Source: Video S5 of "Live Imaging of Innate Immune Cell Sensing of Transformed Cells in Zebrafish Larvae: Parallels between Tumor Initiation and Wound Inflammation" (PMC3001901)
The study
The authors express oncogenic human HRAS (V12RAS) in skin cells of living zebrafish larvae and film how innate immune cells (leukocytes) behave around these transformed cells.

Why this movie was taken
It places three stages of transformed-cell growth side by side, in confocal views of larval trunk skin. A, "initial stage": single cells or two-cell clones. B, "early developmental": larvae at 4-5 days with more than 15 clones, none above 15 cells. C, "late developmental": generally 6-8 days, more than 30 clones, at least one above 30 cells. V12RAS-eGFP (green, membrane) marks rounded mucus-secreting cells, driven by kita:GalTA4. Fli:eGFP gives leukocytes a paler cytoplasmic green; in A's first frame, arrows mark V12RAS cells and arrowheads mark Fli:eGFP leukocytes. In B and C, LysC:DsRed (red) marks leukocytes; these panels are also labelled Fli:eGFP, though the figure legend does not list it for them. Printed clocks differ: about 107 min in A and C, about 160 min in B. Scale bars 48 µm.

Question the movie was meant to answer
How do leukocytes move and behave around V12RAS cells at each of the three stages?

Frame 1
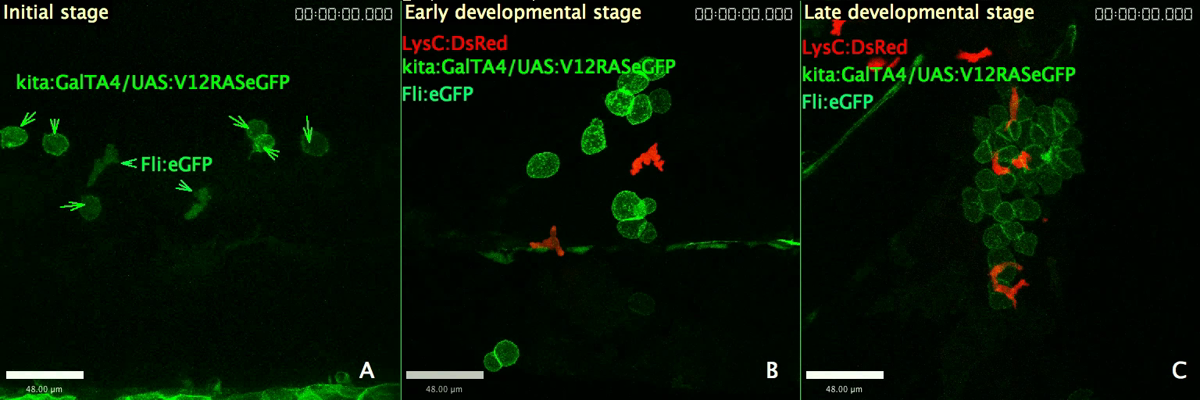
The larval trunk skin is a thin epithelium in which kita-driven Gal4 makes mucus-secreting cells produce V12RAS, a HRAS locked in its active, GTP-bound state that sends continuous growth signals. The eGFP fused to it outlines their membranes. Leukocytes, probably neutrophils and macrophages, normally crawl through tissue by actin-driven protrusion, and in other settings they follow chemical cues to wounds or infection. The movie asks whether they also respond to transformed neighbours, with no deliberate wound, and whether this changes as clones grow.

At the initial stage, V12RAS cells are rounded singles or a touching pair, and two elongated Fli:eGFP leukocytes lie among them without evident contact. At the early stage, small clones have formed, presumably by division, and one teardrop-shaped cell carries a small knobbly bulge. One lobed LysC:DsRed leukocyte sits between clones; another extends three arms along a Fli-positive, probably vascular, strand. At the late stage, a packed mass of roughly 30 cells has leukocytes over or within it. Two of them, one with stronger DsRed, together arch over its lowest cells, while others remain outside. A compact bright eGFP body already lies inside the mass. This suggests leukocytes gather at larger clones, but overlap in a projected view cannot prove contact, and one frame cannot show recruitment.

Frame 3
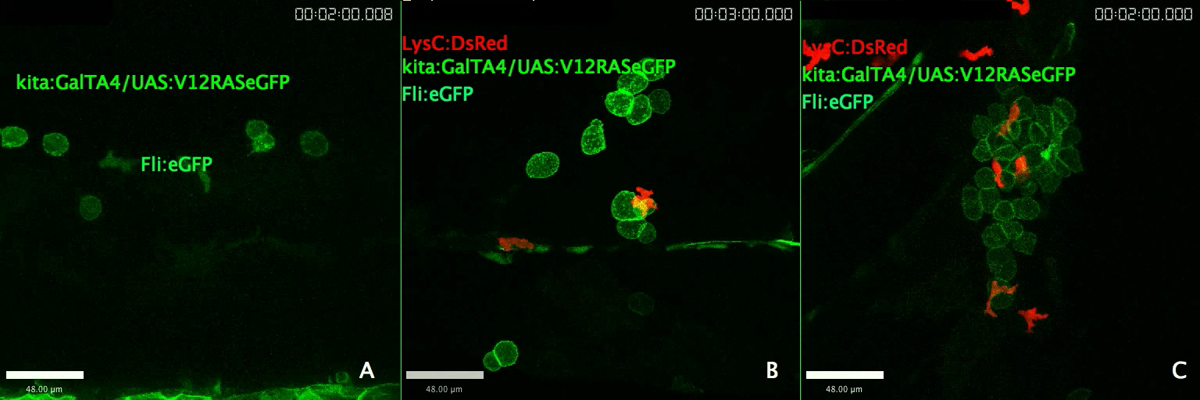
Leukocytes are actively surveying the skin, and at the early stage one has now reached a clone. The LysC:DsRed leukocyte between clones pushes an arm onto the large V12RAS cell, then shifts its whole body over the junction with a smaller neighbour, covering roughly 35 µm of path in 3 min. Such speed fits amoeboid crawling driven by actin protrusion and rear contraction. A short-range cue from the clone may guide it, but one approach could be chance, and the overlapping signals do not show engulfment. The second leukocyte draws in its upright arm and glides along the Fli-positive strand, away from this clone.

Initial-stage leukocytes reshape and one moves about 15 µm in 2 min between V12RAS cells, without evident contact. At the late stage, the pair over the lowest cells separates: one still drapes over the lowest V12RAS cell while the other leaves. Those inside the mass reshape but stay. Contact can therefore be brief, and the V12RAS cells show no visible change.

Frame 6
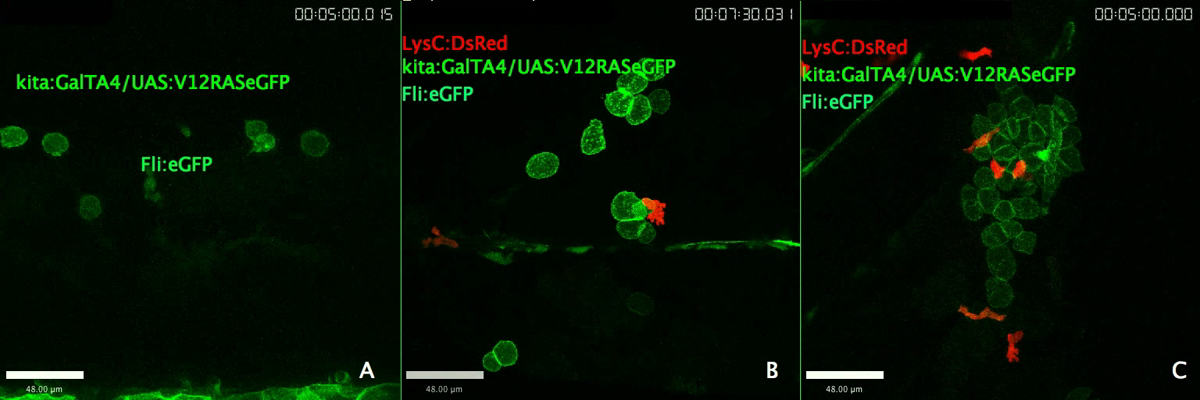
Leukocytes now differ in how long they stay with V12RAS cells, lingering at some and moving on from others. At the early stage, the LysC:DsRed leukocyte has slowed, shifting most of its body off the large cell to the clone's outer edge. It keeps a lobe over the small V12RAS cell, whose rounded outline holds its place beneath the overlap, and it pushes out short knobs. Slowing after fast approach fits adhesion or probing, perhaps an engulfment attempt, but no material is seen removed. The other leukocyte keeps leaving along the Fli-positive strand at about 10 µm/min.

At the late stage, the draping leukocyte slips off the lowest V12RAS cell, while inside the mass one crawls to its margin and a close pair stays. Neighbouring leukocytes therefore behave differently, perhaps because local cues vary.

The initial-stage leukocytes keep travelling, passing between V12RAS cells without evident contact; one shrinks from view, probably changing depth.

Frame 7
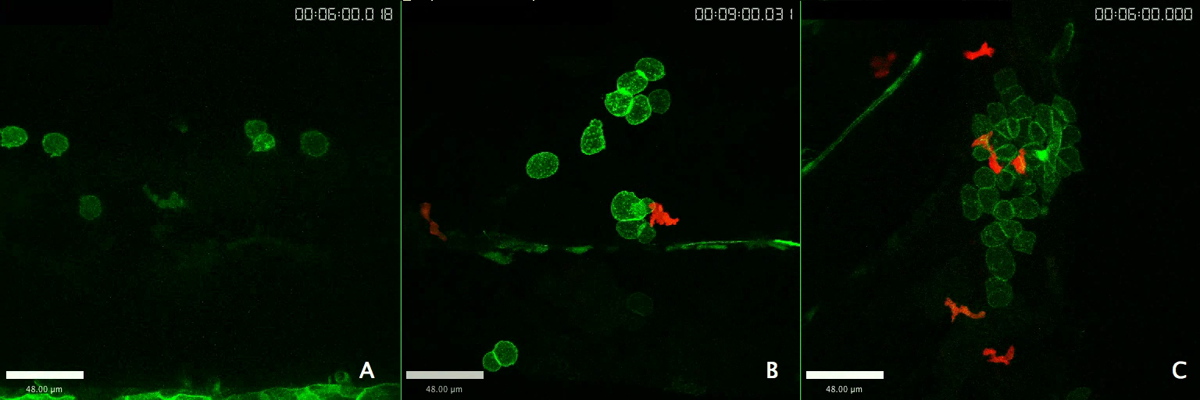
Leukocytes at the early stage now re-aim their crawling, one staying at a clone while the other turns off its path. The LysC:DsRed leukocyte at the clone keeps its rear against the outer edge of the small V12RAS cell but pushes lobes outward, away from it. This looks more like loosening contact than engulfment, and the V12RAS cells keep their outlines. The second leukocyte stops following the Fli-positive strand: its short side arm becomes the front, the body flows into it through a narrow waist, and the arms along the strand withdraw. Actin protrusion has probably switched to a new front, whether by random turning or a local cue.

At the late stage, the draping leukocyte is clear of the lowest V12RAS cell. Within the mass, the close pair separates slightly and the leukocyte at the margin becomes compact, so these three remain while reshaping.

At the initial stage, one Fli:eGFP leukocyte re-extends into a branched shape, still without evident contact.

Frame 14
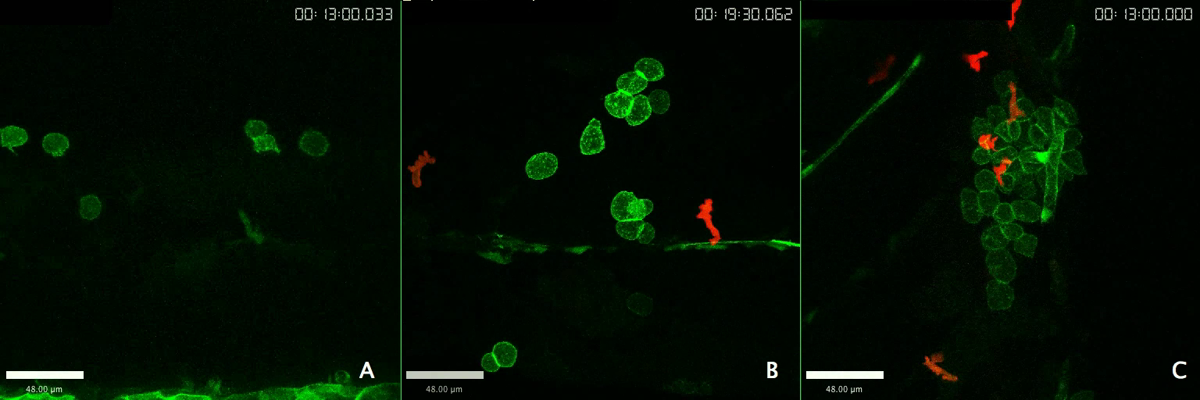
Leukocyte contact with the early-stage clone has ended without killing or removing V12RAS cells. The LysC:DsRed leukocyte pulls free by 10:30, sends a long arm back to the lower small cell, then retracts it. It crawls along the Fli-positive strand, stalls, and turns off with a new front. This supports loosening: contact lasted only minutes, and all four V12RAS cells keep their outlines. It was probably inspection rather than productive engulfment. The other leukocyte leaves view; one reappears nearby, possibly the same cell.

At the late stage, three leukocytes remain in the mass, one crawling to its upper part while the other two meet and separate. The outside pair below also meets, then one exits and the other moves away. A newcomer appears above, so traffic is not simply inward.

At the initial stage, the visible Fli:eGFP leukocyte travels roughly 55 µm without evident contact. One cell of the touching pair gains a pointed edge, either its own protrusion or an overlapping leukocyte, since both carry eGFP.

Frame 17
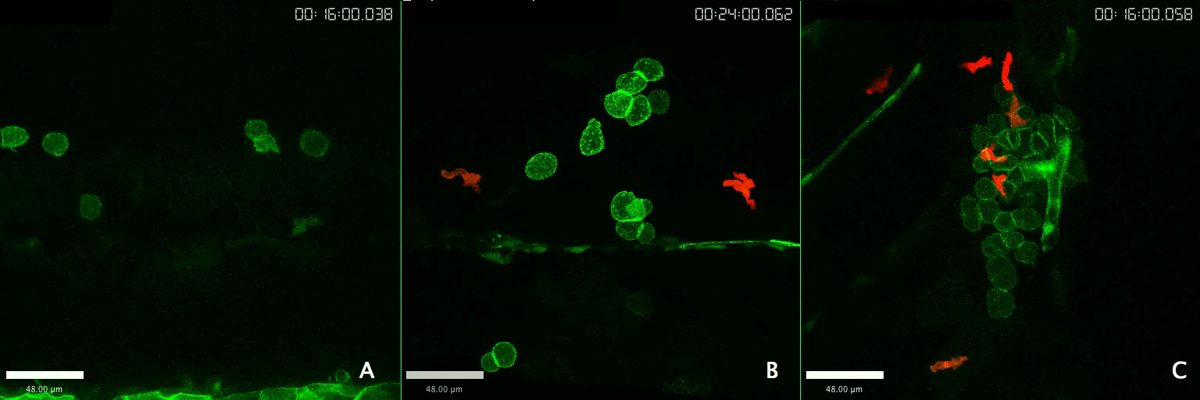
Leukocytes are patrolling at every stage, but only the late-stage mass holds several at once. Three LysC:DsRed leukocytes stay over it, reshaping and shifting only a few micrometres. A fourth crawls in from above, fast at first and then slower as its tip reaches the upper margin. Short-range cues or adhesion could produce this slowing and retention, yet another leukocyte just above the mass and one far below it also reshape with little net travel, so a V12RAS signal is not proven. Along the mass's flank a tube-like eGFP structure, joined to the bright eGFP body, has brightened over several minutes. V12RAS and Fli share eGFP, so this could be a vessel changing depth, a V12RAS cell or a DsRed-negative leukocyte.

At the early stage, the leukocyte that left the clone lets go of the Fli-positive strand and moves off, repeatedly forking its front as actin-driven protrusions probably compete. The other heads toward the isolated V12RAS cell but remains roughly 25 µm short.

At the initial stage, one Fli:eGFP leukocyte travels about 36 µm past V12RAS cells without evident contact, and a faint one enters from the edge. The touching pair's pointed edge stays put, favouring its own shape over a passing leukocyte.

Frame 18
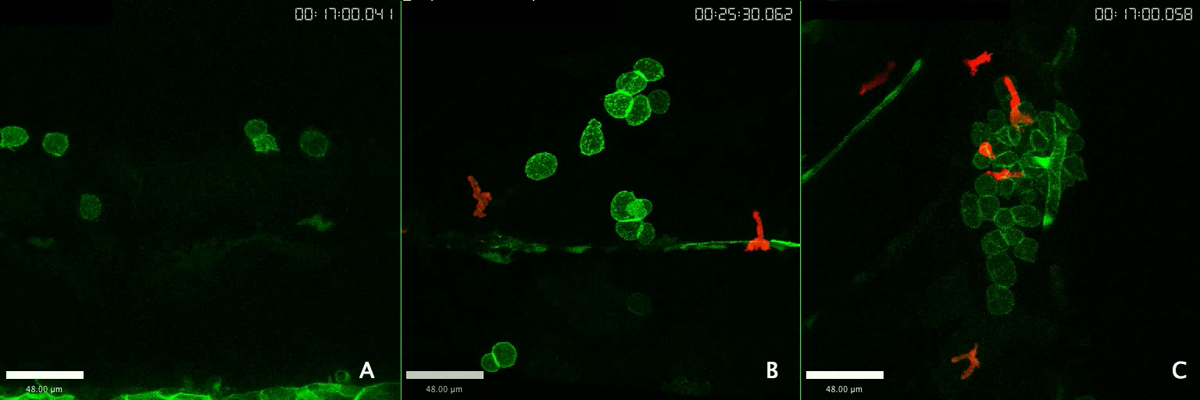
Leukocytes keep patrolling between tissues, and the late-stage mass gains another visitor. The LysC:DsRed newcomer there resumes its crawl past the upper margin and overlaps the leukocyte already at the top, so the two read as one long cell. A shared local cue or a leukocyte-derived signal could bring them together, but the projection cannot prove touch. The other two leukocytes in the mass stay, one rounding and one stretching sideways. Below, another leukocyte moves roughly 13 µm somewhat nearer the mass with a forked front, while one just above barely moves.

At the early stage, the leukocyte that left the clone covers about 30 µm back to the Fli-positive strand and spreads along it, trailing a long, probably rear, arm. The strand may offer adhesion. The other turns its long axis yet stays about 20 µm from the isolated V12RAS cell.

At the initial stage, one Fli:eGFP leukocyte shifts slightly and the faint one that entered moves in, both without evident contact.

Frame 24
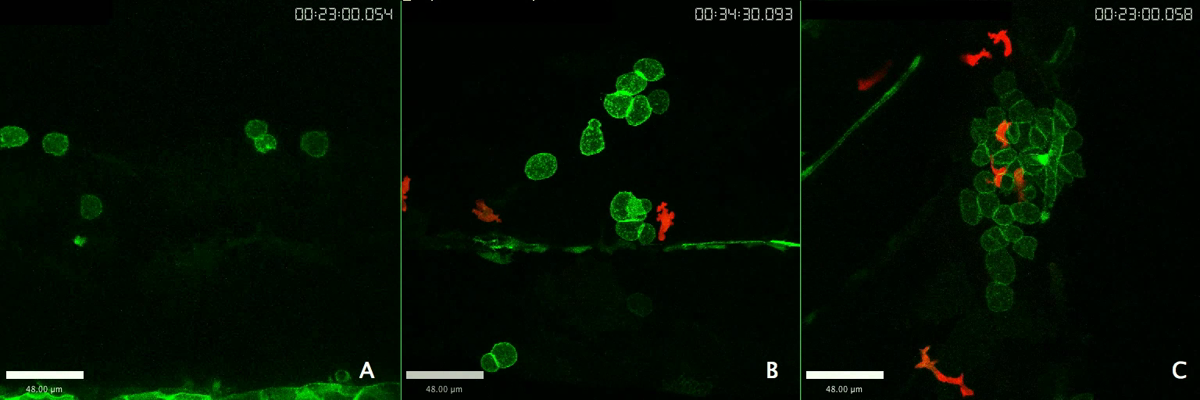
Leukocyte contact with clones is now repeated: the early-stage LysC:DsRed leukocyte that inspected a clone and left has returned to it. It folds its trailing arm into its body and glides about 60 µm along the Fli-positive strand in 6 min, then slows at the lower small V12RAS cell. There it sends an arm up the clone's side, and its body flows into that arm and lets go of the strand. The strand probably gives traction, while the turn at the clone hints at a local cue, though the strand's path leads there anyway. The V12RAS cells keep their outlines, which again suggests inspection.

At the late stage, the overlapping pair separates. One leukocyte, identity uncertain, crawls out to another above the mass while three remain inside, so retention is selective. Below, a newcomer meets the outside leukocyte, and neither approaches the mass.

At the initial stage, a compact signal, possibly a rounded leukocyte, appears near a single V12RAS cell without evident contact. The touching pair's pointed edge has smoothed, so my argument against an overlapping leukocyte weakens.

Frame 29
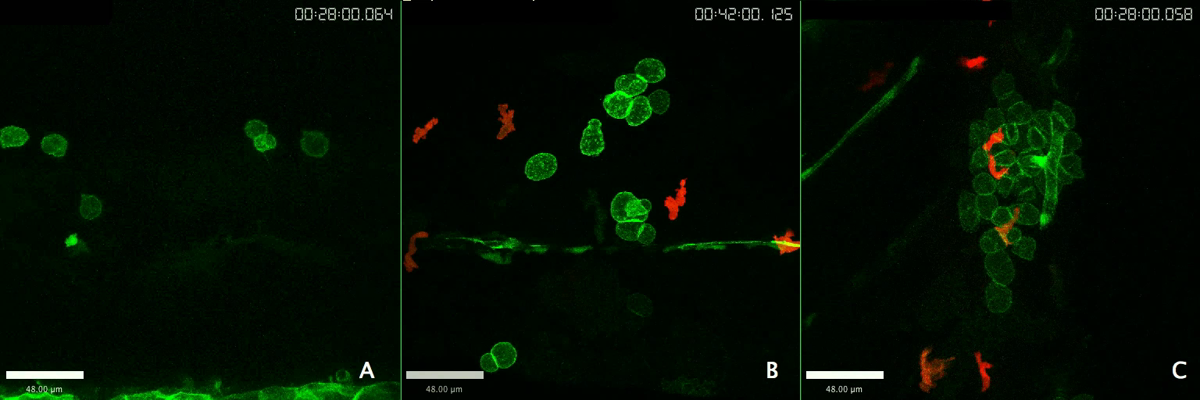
The returning early-stage leukocyte has let go of the clone again, so its visit was another brief one. The LysC:DsRed cell folds in the arm nearest the clone, forks, then commits to an outward front and crawls roughly 15 µm off, leaving every V12RAS outline intact. This weakens the attraction I inferred from its turn. A second leukocyte curves about 60 µm past the isolated V12RAS cell without evident contact, while others arrive at the field's edges, one on the Fli-positive strand. A faint Fli-positive process also rises beside the clone within minutes, probably a leukocyte with little LysC:DsRed, though a vascular process is possible.

At the late stage, three leukocytes stay within the mass. The upper two meet until they read as one curved cell, while the third crawls roughly 25 µm downward among V12RAS cells, so retention does not mean immobility. Outside, the lower pair separates and one upper leukocyte leaves.

At the initial stage, the compact, possibly rounded leukocyte shifts only a few micrometres. Elsewhere a very faint, thin process, probably from a dim leukocyte, reaches the edge of a single V12RAS cell for about 2 min and vanishes: possible contact, too dim to prove.

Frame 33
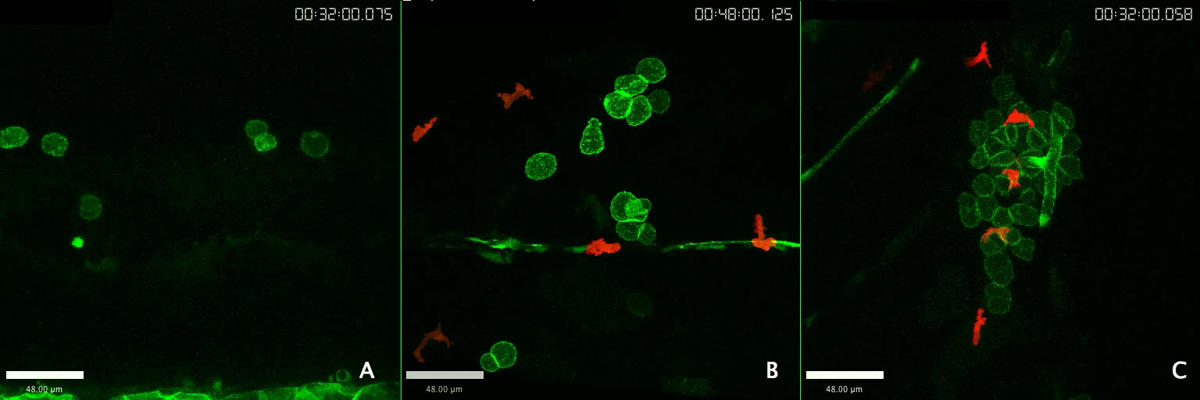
Leukocytes here inspect V12RAS clones by repeated short passes. The early-stage LysC:DsRed leukocyte that had let go of the clone reverses, crawls about 20 µm in 90 s to the clone's lower edge with a rear arm trailing, then gathers that arm in and glides past along the strand's line. It leaves every V12RAS outline intact. Three visits restore some weight to a local cue, although the strand's path still funnels it there. A second leukocyte stretches along the strand, then raises a perpendicular arm. Another leaves the strand and crawls to within about 20 µm of the lower pair. The faint Fli-positive process bends, shifts away and fades, favouring a leukocyte over a vessel sprout.

At the late stage, the upper two leukocytes separate and all three remain within the mass. One from below crawls about 25 µm up to its lowest V12RAS cell, while its companion leaves view.

At the initial stage, the compact signal becomes smooth and round, fitting a rounded leukocyte or a dying cell. A pale, branched Fli:eGFP leukocyte slides out from directly beside it and separates, so the two had overlapped, perhaps one inspecting the other.

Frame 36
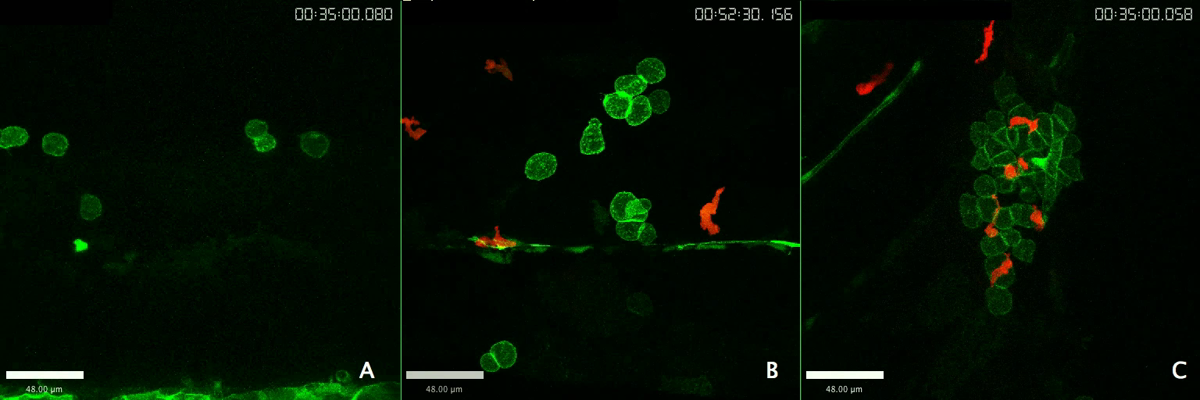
At the late stage, inward traffic now exceeds loss, and leukocytes over the mass rise from three to five. The LysC:DsRed leukocyte from below continues past the lowest V12RAS cell, crawling about 35 µm upward in 3 min. Another appears beside the lower end of the tube-like eGFP strand on the mass's flank, first as a small spot and then as a full body. It probably rose from deeper tissue; exit from a vessel is possible but unproven, since the strand's identity is unknown and it dims as the leukocyte appears. The three residents reshape and stay, while one leukocyte above the mass moves away. This strengthens the case for local attraction or retention.

At the early stage, the thrice-visiting leukocyte leaves along the strand, covering about 65 µm in 4.5 min before spreading over it. The second flows into its perpendicular arm, lets go of the strand, then curves to within roughly 27 µm of the clone. V12RAS outlines remain intact.

At the initial stage, the round signal becomes angular, favouring a living leukocyte over a dying cell.

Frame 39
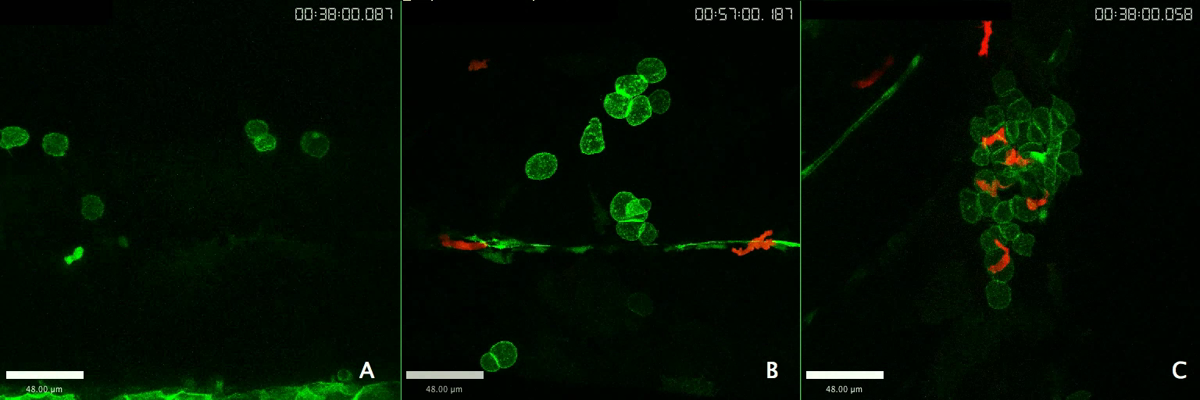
Leukocytes over the late-stage mass are now being retained: all five LysC:DsRed cells stay, each still crawling or reshaping. The uppermost crawls about 20 µm down and across V12RAS cells to the leukocyte below it, while a resident lower in the mass climbs about 20 µm toward the same pair. Three therefore draw close, as a shared local cue or leukocyte-to-leukocyte signalling could explain. The one beside the tube-like eGFP strand stays there. The leukocyte just above the mass briefly throws out a side arm but stays outside, so attraction is not uniform.

At the early stage, no leukocyte contacts a clone. The one that had curved to within about 27 µm drops instead onto the Fli-positive strand, straddles it with arms on both sides, then pulls in its rear and moves farther away. The thrice-visiting leukocyte raises an arm, retracts it, then stretches and glides along the strand away from the clone. The strand again seems to guide crawling.

At the initial stage, the compact leukocyte stretches into two lobes, confirming it is alive, and the pale branched one nearby shrinks, probably changing depth. Neither evidently contacts V12RAS cells.

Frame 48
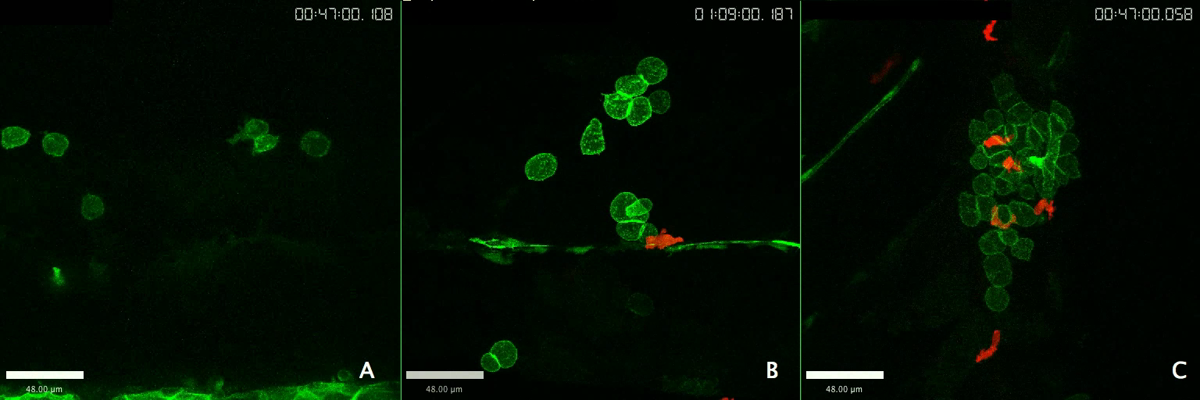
Leukocyte visits to clones recur at the early stage, now by what is probably a second visitor. The LysC:DsRed leukocyte that had straddled the Fli-positive strand glides to the field's edge, lingers, then reverses and crawls about 75 µm along the strand in roughly 6 min. It compacts against the clone's lower small V12RAS cell. The strand's guidance could explain arrival, while a clone cue could explain reversal. In the upper clone, one V12RAS cell now bears a small pointed process, perhaps membrane protrusion or a DsRed-negative leukocyte.

At the late stage, the lowest leukocyte crawls over the last V12RAS cell and out, so the retention of five I described was temporary. Four stay: the upper two join and separate, another curves around a V12RAS cell without visible engulfment.

At the initial stage, branched arms appear beside the touching pair, possibly the first Fli:eGFP leukocyte contact there, though a V12RAS protrusion would look alike. The compact leukocyte crawls about 17 µm away and dims.

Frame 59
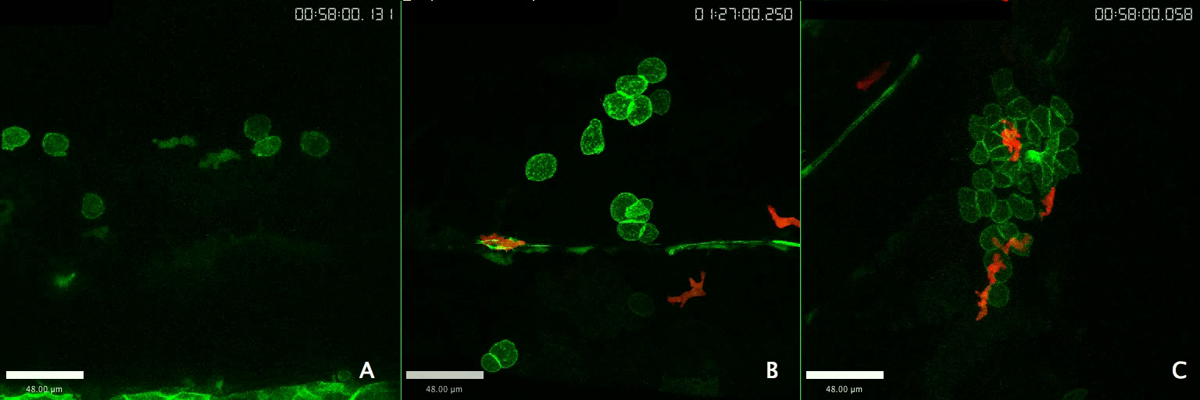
Leukocytes now evidently contact V12RAS cells even at the initial stage, and these contacts end within minutes. The branched arms beside the touching pair were a Fli:eGFP leukocyte: it gathers beneath the pair, detaches, wanders, then crawls away. Within about 4 min of its release the pair loosens: the upper V12RAS cell shifts outward, broadens and dims, and the pair's projected area grows by about a quarter, while a single V12RAS cell nearby keeps its size. Both outlines persist, so this looks like reshaping or loss of overlap, and a leukocyte cause is not shown. A second leukocyte passes against the isolated V12RAS cell and moves on toward the first, so even the smallest clones may be inspected.

At the early stage, the LysC:DsRed visitor shuttles back and forth along the Fli-positive strand beneath the clone for about 12 min, then glides roughly 85 µm away in 6 min. Repeated reversal there favours a local cue over passive guidance, without proving it. The upper clone's pointed process disappears.

At the late stage, two leukocytes crawl up from below, one behind the other, onto the lowest V12RAS cells, where one meets a descending resident. The upper two cluster and the side one stays. Retention persists despite exchange.

